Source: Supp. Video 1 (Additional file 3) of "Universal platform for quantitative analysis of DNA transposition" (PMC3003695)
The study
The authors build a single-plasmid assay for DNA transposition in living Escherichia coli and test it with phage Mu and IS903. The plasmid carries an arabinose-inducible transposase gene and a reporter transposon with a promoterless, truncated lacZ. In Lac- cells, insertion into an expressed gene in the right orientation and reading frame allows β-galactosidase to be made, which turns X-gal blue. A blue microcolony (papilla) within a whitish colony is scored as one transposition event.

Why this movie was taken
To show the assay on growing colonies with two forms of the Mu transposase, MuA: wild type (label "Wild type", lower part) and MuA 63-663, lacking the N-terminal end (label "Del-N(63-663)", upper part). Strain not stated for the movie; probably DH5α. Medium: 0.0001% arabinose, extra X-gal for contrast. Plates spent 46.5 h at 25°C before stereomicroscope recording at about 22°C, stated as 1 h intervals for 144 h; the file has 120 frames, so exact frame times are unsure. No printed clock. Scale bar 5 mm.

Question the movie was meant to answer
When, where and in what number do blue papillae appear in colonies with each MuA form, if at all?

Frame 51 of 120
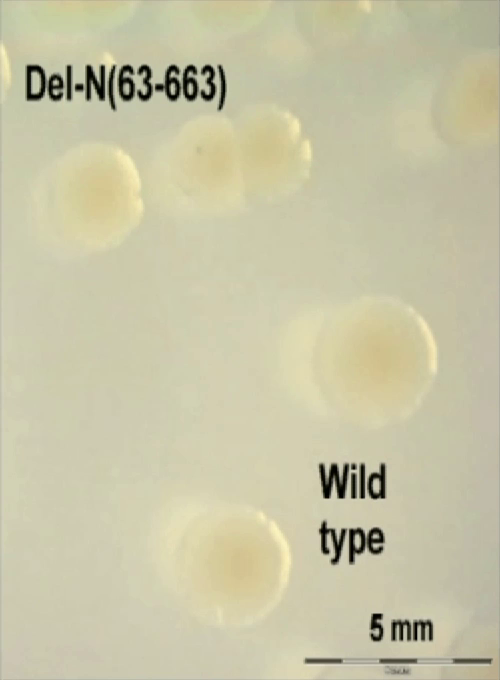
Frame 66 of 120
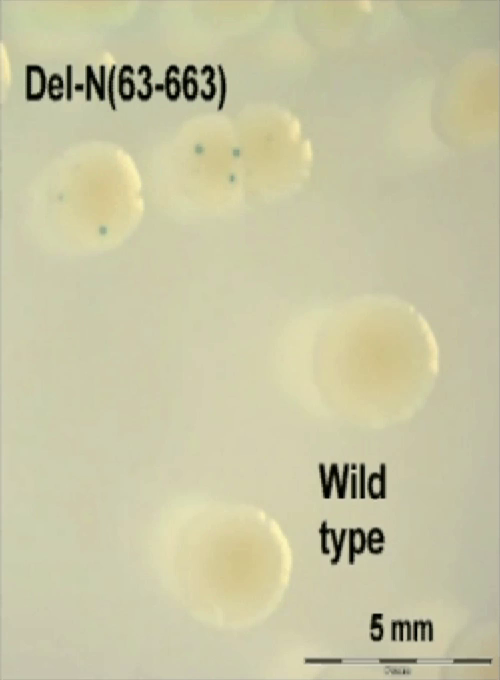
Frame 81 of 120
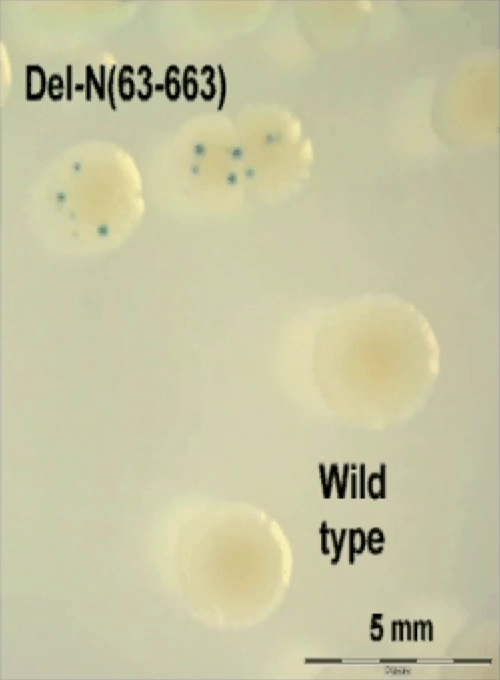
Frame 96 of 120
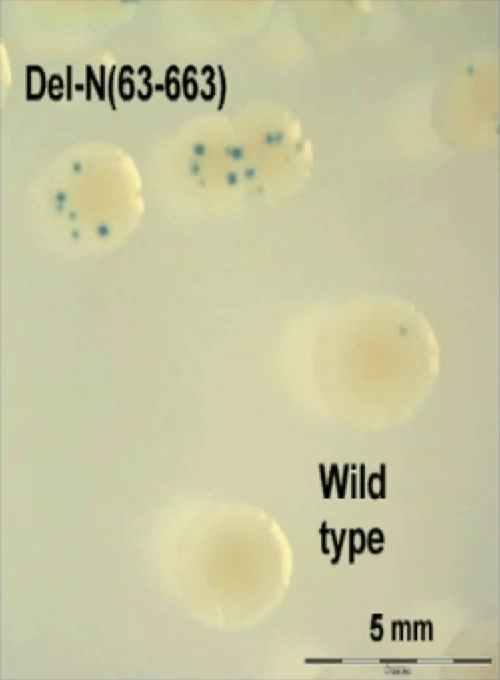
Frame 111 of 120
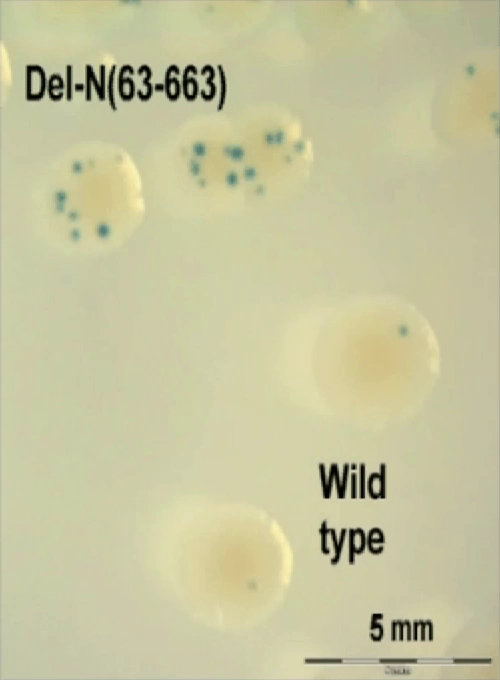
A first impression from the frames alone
Papillae become visible only after colony spreading has nearly stopped. Seen: edges are almost static by about frames 45-50. The first MuA 63-663 papilla becomes visible at frame 49, and those in the neighbouring clone or isolated colony follow by about frames 55-69. All lie behind the rim as round spots, not outward-widening sectors. Inference: some colony-wide change at growth arrest may release events or make existing ones visible. Candidates are a switch to lactose (if present), relief of catabolite repression of the arabinose promoter, or stress effects on MuA assembly. A plain dye and outgrowth lag is also possible. The movie fixes the order of events but not the cause.

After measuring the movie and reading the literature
Blue spots become visible after colony spreading slows
In one film of bacterial colonies carrying a jumping gene that can switch on a blue colour, none of the 21 spots timed in five colonies was securely visible before the film's 51st frame, when the measurable colony edges had almost stopped; the film does not show why, though growth of rare converted cells on milk sugar is the usual explanation.

What cannot be decided comes first. There is one movie, no lactose-free plate, no shifted arrest and no dating of insertions, so the cause of the delay is untested.

The order of events is real for the colonies counted. Edge traces worked in three of five labelled colonies; each stood at about 92-96% of its late radius by frame 50. The touching Del-N pair was judged by eye. Slowing is gradual rather than a sharp stop. Of 21 blue spots, 19 in Del-N and two in wild type, none is secure before frame 51, with a possible trace at 49. Because that search began at frame 42, I repeated it from frame 15. Nineteen of 21 again start at 53 or later; two give earlier values, but their traces sit in rim glare and rise only at about 85 and 109. A search not tied to known spots found only weak early peaks, none of which grew into a spot. Sham sites fired in 32 of 370, so the faintest late spots are less certain. Six further spots in unlabelled margin colonies also appear late.

The usual explanation is outgrowth on lactose. The plates contain 0.05% lactose, and papers on sister assays say that converted cells continue on lactose when other carbon runs out (PMC6954556; PMC12539621). The movie itself does not show outgrowth: spots darken, but their width at half maximum hardly changes. Nor does arrest act as a clock, since the two wild-type spots come about 40-60 frames after their edges slow. The first spot also comes earlier in plate age than Figure 2's 25°C curve would suggest, with three times the X-gal and another MuA, so visibility may depend partly on dye.

Does arrest trigger transposition? If events followed colony area, zero of 19 before frame 51 would be unlikely without a lag (p = 0.0004 or 0.003, by area model), but a lag of about 20-30 frames makes it ordinary (p = 0.16-0.31). My earlier values used guessed radii and are withdrawn.

The source paper already reports the delay and links it to growth rate; all its figures and available supplements were opened. Only the frame-by-frame order against edge slowing is left as new, and it is what the assay would lead one to expect. The decisive test is junction PCR before, during and after arrest, with and without lactose.

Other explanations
(1) Fixed colour/outgrowth lag alone, arrest coincidental, about 12%. If events followed covered area, the fraction expected before frame 51 and the chance of seeing 0 of 19 Del-N spots are: no lag 33%, p = 0.0004; lag 10 frames 25%, 0.004; 20 frames 17%, 0.03; 30 frames 9%, 0.16; 40 frames 2%, 0.65 (eye-read diameters). With the WT2 ray and zero area before frame 25: 26%, 0.003; 16%, 0.03; 6%, 0.31; 0%, 1.0. So a lag of about 20-30 frames suffices and is not excluded. (My earlier figures of 29% and 20%, a check, used guessed early radii and are withdrawn.) Treats spots as independent and area as cell number. (2) Transposition itself raised by growth arrest (catabolite relief of PBAD, stress, MuA assembly), about 10%. Compatible: onsets spread over 51-107 (4,4,4,2,3,2 per 10 frames; KS p = 0.67 against uniform), but a spread of pre-existing clones fits equally. No measurement of MuA or insertions. (3) Move to the microscope (25 to 22°C, lamp), about 3%: it precedes the first spot by about 49 frames, and Figure 2 shows late onset in other plates too. (4) Compression, glare or drift: explains the weak early peaks and two false early onsets, but not the strong spots.

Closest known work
Nearest opened: PMC12539621. Same: lactose/X-gal papillae in E. coli; states that colony growth slows as carbon is limiting and already converted cells continue on lactose; lacY required. Differs: CRISPR adaptation, end-point at 5 days, no time-lapse. PMC6954556 (passages). Same: transposon lacZ papillae; more with more lactose because papillae continue when other carbon is exhausted. Differs: Hsmar1, 37°C, end-point. PMC5431349 (passages). Same: papillae appear on colonies that have ceased growing, from about day 4. Differs: cyaA mutants, maltose, mutations mostly not transposition. PMC3003695 (source) reports the delay. Left as new: only the frame-by-frame order of edge slowing and 21 onsets for mini-Mu, a small detail. From memory only, not found by search and not checked: Shapiro, Cairns and Maenhaut-Michel on starvation-linked Mu araB-lacZ fusions.

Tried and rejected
Edge tracking by radial profile and dynamic programming failed on most rays; the Del-N area fraction in a check is not used. WT1 down and both Del-N and WT2 down traces in a check also failed. Whole-image peak finding was swamped by compression blocks. Onset search from frame 42 could not by itself show absence earlier; replaced by searches from frame 15. Early onsets for N8, I6 and one top site were followed up and rejected on their traces. Area-model p-values with guessed radii withdrawn; rerun in a check. Spot width as proof of outgrowth rejected. Insertion dates cannot be back-extrapolated.

